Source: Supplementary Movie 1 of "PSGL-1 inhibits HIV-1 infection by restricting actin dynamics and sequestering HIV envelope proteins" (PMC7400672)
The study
The authors ask how PSGL-1 acts on HIV-1 infection, and whether its cytoplasmic domain affects actin filaments. Part of the work uses purified proteins in a flow cell, with no cells present.

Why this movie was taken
It belongs to a pair testing filaments exposed to the actin-binding protein cofilin, either with GST alone or with the PSGL-1 cytoplasmic domain fused to GST. By file order this is the GST-alone control; no label in the frames confirms it. Purified actin, polymerized in vitro and labelled with a rhodamine dye (shown in grey), was mixed with GST for 30 min and injected into a flow cell coated with N-ethylmaleimide-myosin. Cofilin was then injected (0.2 µM in the methods, 10 µM in the supplement). Single filaments are seen by TIRF microscopy, 100x objective, one panel. The methods give one image per second for 5 min, but the file has 100 frames, so the timing is uncertain, as is the moment of cofilin arrival. No clock or scale bar.

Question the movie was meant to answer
What happens to the number, length and shape of actin filaments over time in the presence of cofilin and GST?

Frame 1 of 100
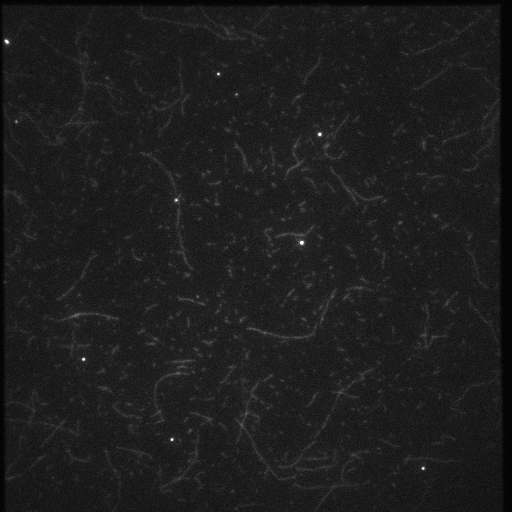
The system is purified actin with no cells: monomers assembled into two-stranded helical filaments, carrying rhodamine and held to the glass by NEM-myosin, whose modified heads grip actin without walking along it. TIRF shows only filaments close to that surface. In other work, cofilin binds preferentially to the older, ADP-bound subunits of a filament, binds cooperatively and overtwists the helix; the filament then tends to break where decorated and bare stretches meet. Severing should therefore open gaps within a filament and multiply its ends, whereas depolymerization alone should shorten it from existing ends. GST is not expected to bind actin, so if this is the GST control, it should show what cofilin does unopposed.

The population is already very mixed. A minority of long filaments, some crossing, lie in smooth arcs or sharper bends, probably pinned by myosin at several points, and most run without obvious breaks. Among them lie very many short pieces and near-point specks. These may be filaments sheared during mixing and injection, short filaments from assembly, or early cofilin products; one frame cannot separate these, since cofilin's arrival is unmarked. The few intense, compact spots are probably dye or protein aggregates rather than filaments.

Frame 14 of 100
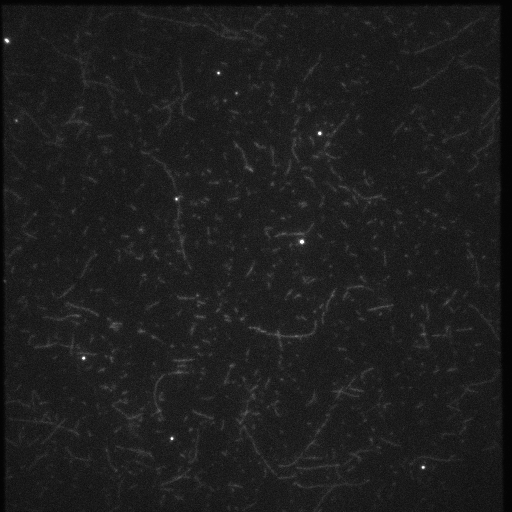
Loosely held actin is rearranging, and little has certainly been cut yet. The long filament left of centre seems to break in the first few frames, but where it parts it was at first about twice as bright, and the two separated strands add up to more than the original length. Two overlapping filaments have therefore probably slid apart: one stays on its line, while the other slides outward, then swings away. That moving strand folds back at its outer end and finishes about a third shorter, with short pieces nearby, so it may have been cut at the fold. In other work, cofilin severs bent filaments more efficiently (PMC10111394); light-induced damage to rhodamine-actin could also break them. The narrow, offset gap just beyond the bend of the central filament is present from the start and does not widen, so its outer arm is probably a separate filament, or the product of an older break.

New pieces are also landing from solution: a short filament appears across the intact stretch of the central one, and others appear to its right. Fragment counts alone would therefore overstate severing. Many long filaments persist, though some look patchier, which could be early fragmentation, bleaching or partial lift-off.

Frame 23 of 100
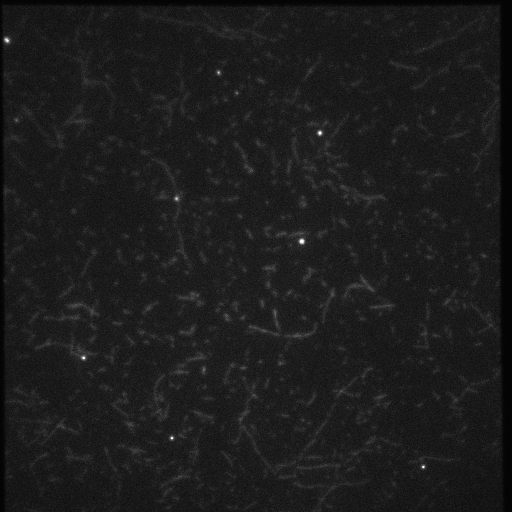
Severing now shows clearly at two sites, both opening at about frame 19. The central filament loses signal just beside the short filament lying across it, falling to well below its neighbours, and the gap is still there at the end with both sides in line. The filament through the bright spot left of centre opens a gap below that spot, again with both pieces left in place. Internal gaps with little end-on shortening fit cofilin cutting between myosin anchors, although photodamage could do the same. A third candidate is the short filament beside the largest bright aggregate, which loses its upturned end at its bend. The curved filament at lower left also shows a narrow gap at its top, but slack there could look alike.

The short crossing filament shifts along its own axis until it stands mostly to one side of the central one. NEM-myosin does not walk, so this is probably drift or thermal sliding of a loosely held piece. Other long filaments persist but look fainter; bleaching or slight defocus could contribute, so dimming alone does not show subunit loss.

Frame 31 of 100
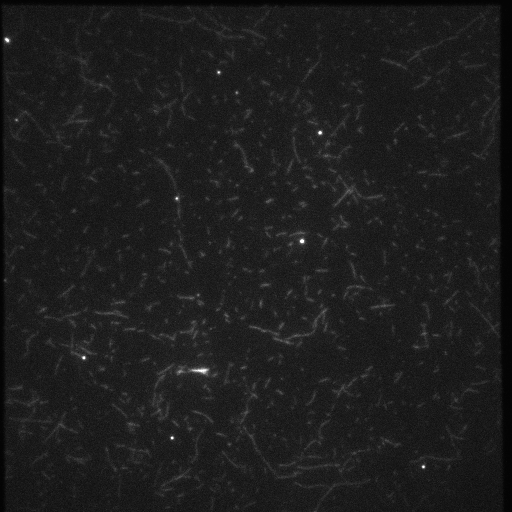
The cut in the central filament now proves real. Near frame 27 the free end of its right-hand stretch swings down out of line with the left arm, which stays put, as when severing leaves an end untethered. The short crossing filament swings through the gap and comes to lie along the underside, bridging the two parts. Beyond the bend, the outer arm slides down alongside the upturned end and forms a fork. It moves independently, so it is a separate strand there, and the closed gap is overlap rather than re-annealing.

The filament through the bright spot left of centre keeps its gap below the spot with both pieces in line, probably a tethered cut. The long diagonal filament at lower right slackens and buckles into an S between its anchors, without a clear break.

A very bright elongated body lands at lower left-centre after a brief earlier spot; it is probably a bundle or aggregate from solution. A filament also lands across the kinked one at upper right. Sharper focus now resolves more specks, so neither earlier dimming nor the apparent count increase measures cofilin activity.

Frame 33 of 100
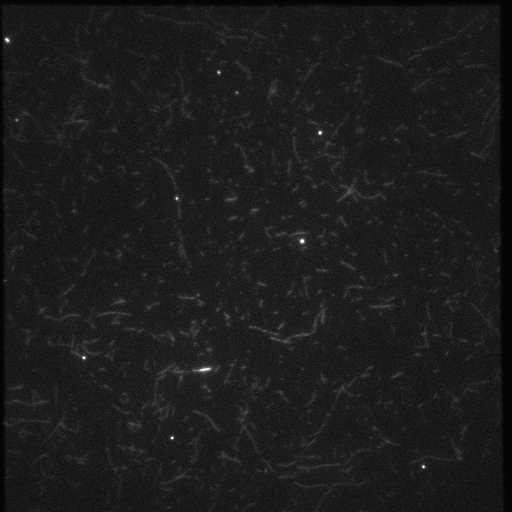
Most filaments are fluctuating between their myosin anchors over this short interval, and only one site suggests new cutting. The buckled diagonal filament at lower right straightens back into one nearly continuous line, so its slack middle had bent without breaking.

The candidate for severing is the angled filament at lower centre. Its upper arm, a continuous line at the start, opens a gap above the bend and leaves short pieces there, while the lower arm stays in place. Cofilin cutting would do this, though detachment or photodamage could do the same. On the central filament, the left arm still ends short of the right-hand stretch, with the former crossing strand lying under both and hiding the cut; the fork beyond the bend swings open, then closes, so the outer arm remains mobile.

New short filaments land near the top centre, so pieces are still arriving from solution. The fainter signal overall probably reflects focus or bleaching, not measurable actin loss.

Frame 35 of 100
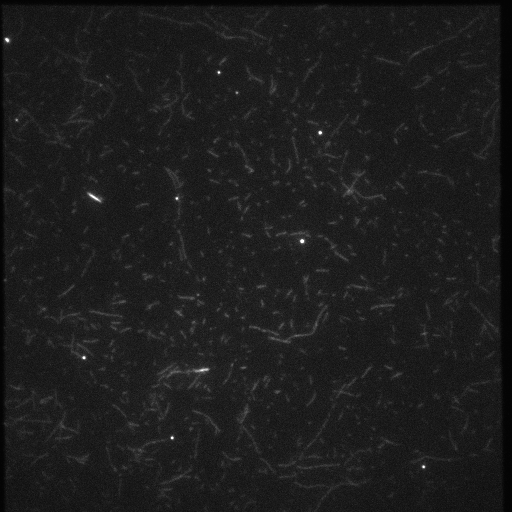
Filaments are mainly being rearranged and joined by others here, with no certain new cut. The upper arm of the filament through the bright spot left of centre is a single arc at first, with a short free strand beside it. That strand then attaches near the tip and the arm splays into several lines. This could be a neighbour settling along the arm, or a freed end folding back; the fork alone does not show severing. The gap below the spot stays open.

Near the bright elongated body, the curved arm of the neighbouring filament is no longer a continuous line late in the interval, and short strands lie along it. They may be local cutting products, new arrivals, or parts of a slack arm that has bent out of the evanescent field.

Material is clearly still landing. A second very bright rod, probably a bundle, settles to the left; a long curved filament reaches the lower left bright spot; and short pieces line up end to end below the largest bright spot, too abruptly for ordinary elongation. On the central filament, the left arm still ends beside the lower strand and the fork closes again.

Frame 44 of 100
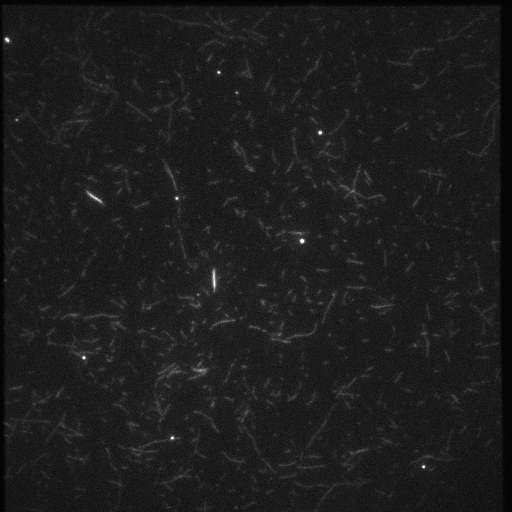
Landing and side-by-side association dominate this interval, and no new cut is certain. The splayed upper arm of the filament through the bright spot closes into one smooth line about one and a half times as bright as at the start, so a free strand has probably settled alongside it. The gap below that spot stays open. On the central filament, the arm beyond the bend swings outward and the offset gap reopens late, as expected for a separate, loosely held strand. Its left arm shows a dim notch, a possible site of further cutting, though slack could look alike. The long filament at upper right is already two offset pieces at the start, so its broken appearance is not new.

The bright body at lower left-centre dims and frays into strands that partly regather, so it is probably a loose actin bundle shedding filaments rather than a solid aggregate. The neighbouring curved arm reappears as a line, so its loss was at least partly movement.

Another bright rod lands nearby, and a curved filament settles left of the central one, so supply from solution still confounds counts. Below the largest bright spot, aligned pieces separate and one drifts on.

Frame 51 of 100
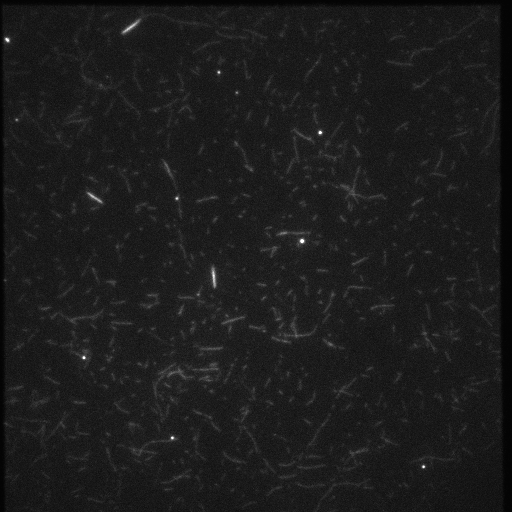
The central filament is cut again, this time in its left arm. The inner half of that arm bends, swings away from its line and is gone by about frame 49, while the outer half stays anchored. A freed piece leaving beside a fixed one fits internal severing, probably by cofilin, although photodamage remains possible.

Other apparent breaks are less secure. The long horizontal filament at left alternates between one wavy line and two pieces, and the short piece beyond its right end already lies there at the start, so overlap and separation explain this as well as cutting. The lower-right diagonal buckles and straightens again; its upper part looks dotted, which out-of-plane bending could produce.

The bright body at lower left-centre stays compact, then separates late into several roughly parallel strands, strengthening the loose-bundle reading. Another bright rod lands abruptly at the end of the long top filament. The filament beside the largest bright spot lengthens too suddenly for ordinary growth, probably because a neighbouring piece aligned or overlapped with it. New filaments therefore still cannot be counted as severing products.

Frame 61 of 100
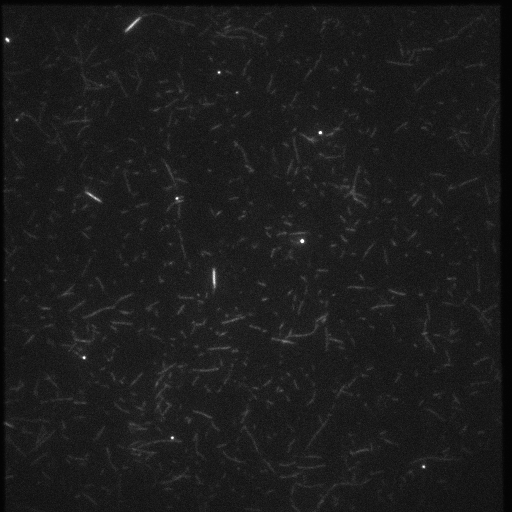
Fragmentation reaches several filaments. The kinked filament at upper right loses the tip of its right arm near frame 53: a short piece stays beyond a gap on the old line, while the shortened arm begins to swing, as when a cut releases it from an anchor. The long top filament loses its stretch beyond the middle by frame 55 and does not recover it. Cofilin severing fits both, though photodamage remains possible.

In the loose bundle at lower left-centre, the strands first gather into a bright continuous arc, then within a few frames give way to short, disordered pieces that end as a broken trail along much of the old path. Pieces remaining on the path favour internal cuts over loss from the ends, but strands here have come apart and regathered before, so unravelling of already short filaments could look similar.

On the central filament, the arm beyond the bend slides down past it while the horizontal stretch stays put, confirming that the two are separate strands. The filament beside the largest bright spot separates into offset pieces, consistent with overlap, so this need not be a new cut. The three bright rods remain compact, and many thin filaments persist, so cutting is still patchy.

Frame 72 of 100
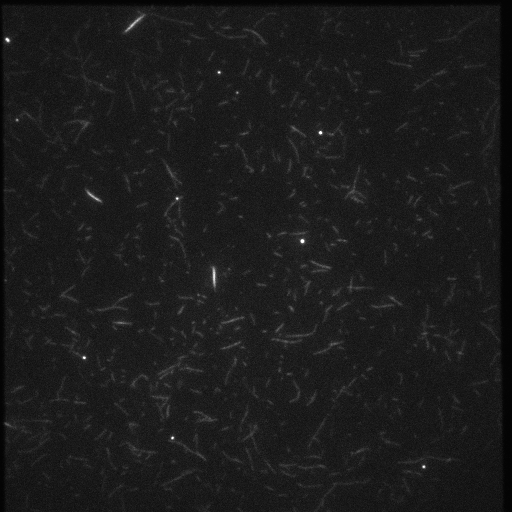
Fragmentation now reaches stretches that had held together for most of the movie, and freed pieces move away from their old lines. In the filament through the bright spot left of centre, the part below the earlier gap starts as a nearly straight strand, kinks midway, then resolves into a bent upper group and a separate curved lower piece. This fits an internal cut releasing tension between myosin anchors. The long filament at lower centre likewise gives way to short, misaligned pieces, some possibly new arrivals. Cofilin severing is the likely cause, but photodamage remains possible.

On the central filament, the last anchored piece of the left arm comes loose near frame 64 and drifts away, completing the loss of that arm. The horizontal stretch keeps its upturned end, while the separate strand that had overlapped that end swings off.

The fraying body at lower left-centre keeps dispersing: its upper pieces gather along a new slant, while the middle of the trail empties, so fragments are probably detaching or shifting as well as being cut. Longer filaments appear abruptly just right of the central one and below the largest bright spot, so landing continues. The bright rods stay intact but bend slightly, supporting flexible bundles.

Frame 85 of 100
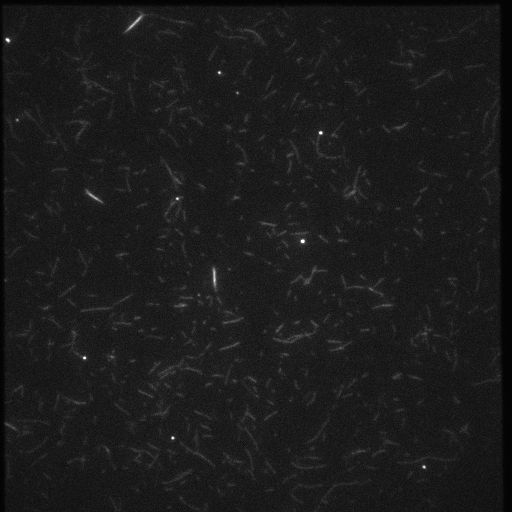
Fragmentation continues, and the lower-right diagonal filament now shows a convincing cut. It starts as a faint line that is dotted in its upper part. By about frame 76 the upper end of its lower strand is free and swings and bows, while the lower end stays near its old anchor and only scattered pieces mark the path above. Free movement of one end favours a real internal cut, probably by cofilin, over bending out of the field, although photodamage could also contribute. Below the bright spot left of centre, the freed curved piece dwindles to short remnants, through further cutting or detachment.

On the central filament, the horizontal stretch and its upturned end persist together, with short mobile pieces passing over the end.

Below the largest bright spot, a V-shaped pair gives way to an upright strand, then to a zigzag of linked or overlapping pieces. Such rapid changes suggest weakly tethered or newly arriving filaments rather than growth. The bright rods remain intact, perhaps because bundling supports their strands; in other work, fascin bundling slows cofilin disassembly of filaments (PMC10949937), though no crosslinker is described here.

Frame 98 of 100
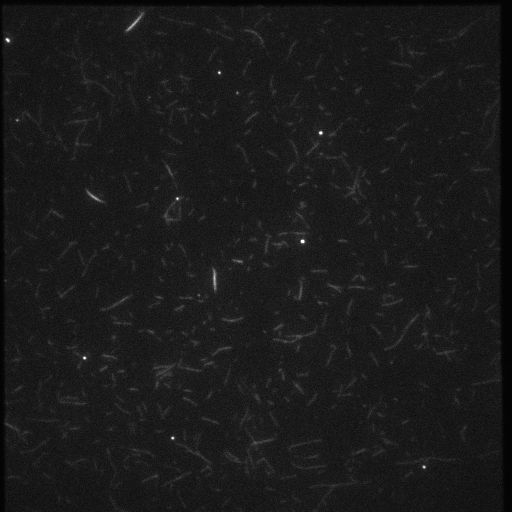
Severed and loose pieces continue to swing free, leaving mostly short filaments with a few long ones among them. The lower strand of the lower-right diagonal pivots about its lower end within a few frames, near frame 90, and settles almost crosswise beside the neighbouring parallel filaments. It has turned rather than dissolved, which confirms that the earlier cut left its upper end free and that one anchor still held. The angular filament below and right of the largest bright spot gives way to separate short pieces. The hooked one beneath the upper bright spot comes apart at its curve and its straight upper part swings away; either a cut or the parting of two overlapping filaments would do this. The nearby zigzag opens, folds into a narrow V and ends as a short upright piece, supporting weak tethering rather than growth.

Survival remains uneven: the central filament keeps its horizontal stretch and upturned end, and the bright rods stay compact while bending. A long curved filament appears late to its right, so landing still confounds counts.

Overall, internal gaps with little steady end-on shortening fit cofilin severing. Without a cofilin-free comparison, however, this movie cannot exclude photodamage, or show whether PSGL-1 would change the outcome.

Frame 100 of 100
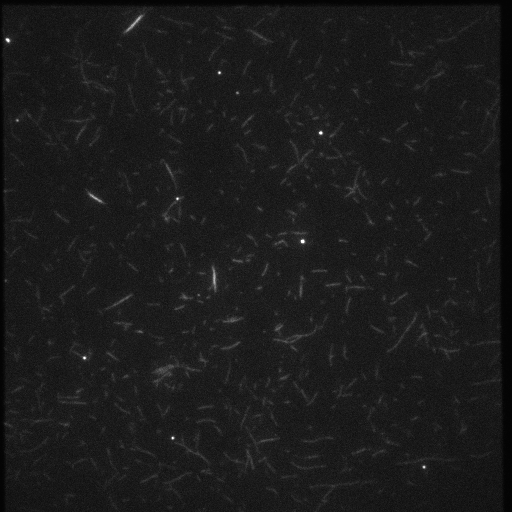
The actin mostly fluctuates between its myosin anchors over these last frames, and no new cut is certain. The best candidate is the triangular arrangement hanging below the bright spot left of centre, whose lower side rounds, then opens while its flanks remain. Severing could do this, but so could a slack strand moving out of the evanescent field.

In the loose bundle at lower left-centre, one strand briefly reaches outward, then the strands gather into a tighter, ragged group, so its fragments are still held together without being rigidly fixed. Beneath the upper bright spot, the freed straight piece drifts until it lines up with a neighbouring piece and crosses the curved filament beside it. A line that looks newly formed can therefore be two old pieces meeting end to end.

The horizontal stretch of the central filament, the curved filament to its right and the bright rods all survive, as does the pivoted strand of the diagonal. Cutting therefore remains patchy and incomplete when recording stops, with many short pieces still bound to the surface.

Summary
Purified actin filaments, held at scattered points by NEM-myosin that grips but does not walk, were gradually broken into shorter lengths while loose parts kept fluctuating. At frame 1 long, smooth filaments already lay among many short pieces. An early apparent break, in the left horizontal filament, was probably two overlapping filaments sliding apart. The first clear cuts opened at about frame 19, in the central filament and below the bright spot left of centre, and both lasted. The central filament then lost its left arm in steps (frames 46–64), the kinked upper-right filament lost the tip of one arm (about frame 53), and the strand below the bright spot divided again (by frame 72). The lower-right diagonal was cut by about frame 76; near frame 90 its lower strand pivoted on its anchor and stayed bound. Some cut pieces stayed on line, others swung or left. Material also landed throughout, including a bright frayed body (about frame 28) and three bright rods (frames 34, 38–39 and 46), probably bundles. Cofilin severing best explains the internal gaps, though photodamage could contribute. Frame numbers serve as time: at one image per second the file would span about 100 seconds, but the interval is unconfirmed.

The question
Partly answered. When filaments are traced, their mean length falls by about a quarter from the first frames to the last, the share of traced length in long filaments falls from about half to about a third, and the number of traced pieces rises by roughly a quarter to 40%. These sizes depend on detection settings: a simple brightness threshold, which misses faint long filaments, shows little length change. Landing, overlap and focus also prevent a reliable count of cuts. Total traced length shows no steady fall, and the gaps are internal, so severing fits better than end depolymerization, though landing could mask some loss. Shape changed from long arcs to mostly short pieces, with some kinks and crossings. The movie does not prove that cofilin caused this: its arrival is unmarked and there is no cofilin-free comparison. The GST identity is inferred from file order. In the paired movie, listed as the PSGL-1 domain, filaments are already longer at the start and the traced share in long filaments changes little in focused frames. That agrees with less cutting there, but the different start and one field per condition prevent a firm conclusion.

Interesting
First, three bright rods stay compact while thin filaments fragment, yet another bright body dims and frays from about frame 35. Fascin bundling slows cofilin disassembly in other work (PMC10949937), so tight packing may shield actin, or neighbouring strands may simply hide cuts. No crosslinker is described here. The contrast is clear, its cause uncertain. Labelled cofilin on bundles of known crosslinking would test it.

Second, filaments associate: one settles along the upper arm of the filament through the bright spot (frames 34–44), and short pieces converge near the bend of the kinked upper-right filament from frame 29 to frame 100. A dense myosin patch may capture them, or filaments may stick to one another. Persistence is fairly sure, mechanism a guess. Imaging labelled NEM-myosin and varying its density would help.

Third, loose filaments form sharp kinks and V shapes (frames 72 and 85–98), and the diagonal buckles into an S (frame 31). In other work, cofilin-decorated actin is more flexible (PMC9068697), so these could be decorated regions, but overlapping fragments or slack between anchors look alike. Confidence is low. Two-colour imaging of cofilin and actin, with bending measured before and after its arrival, would separate them.

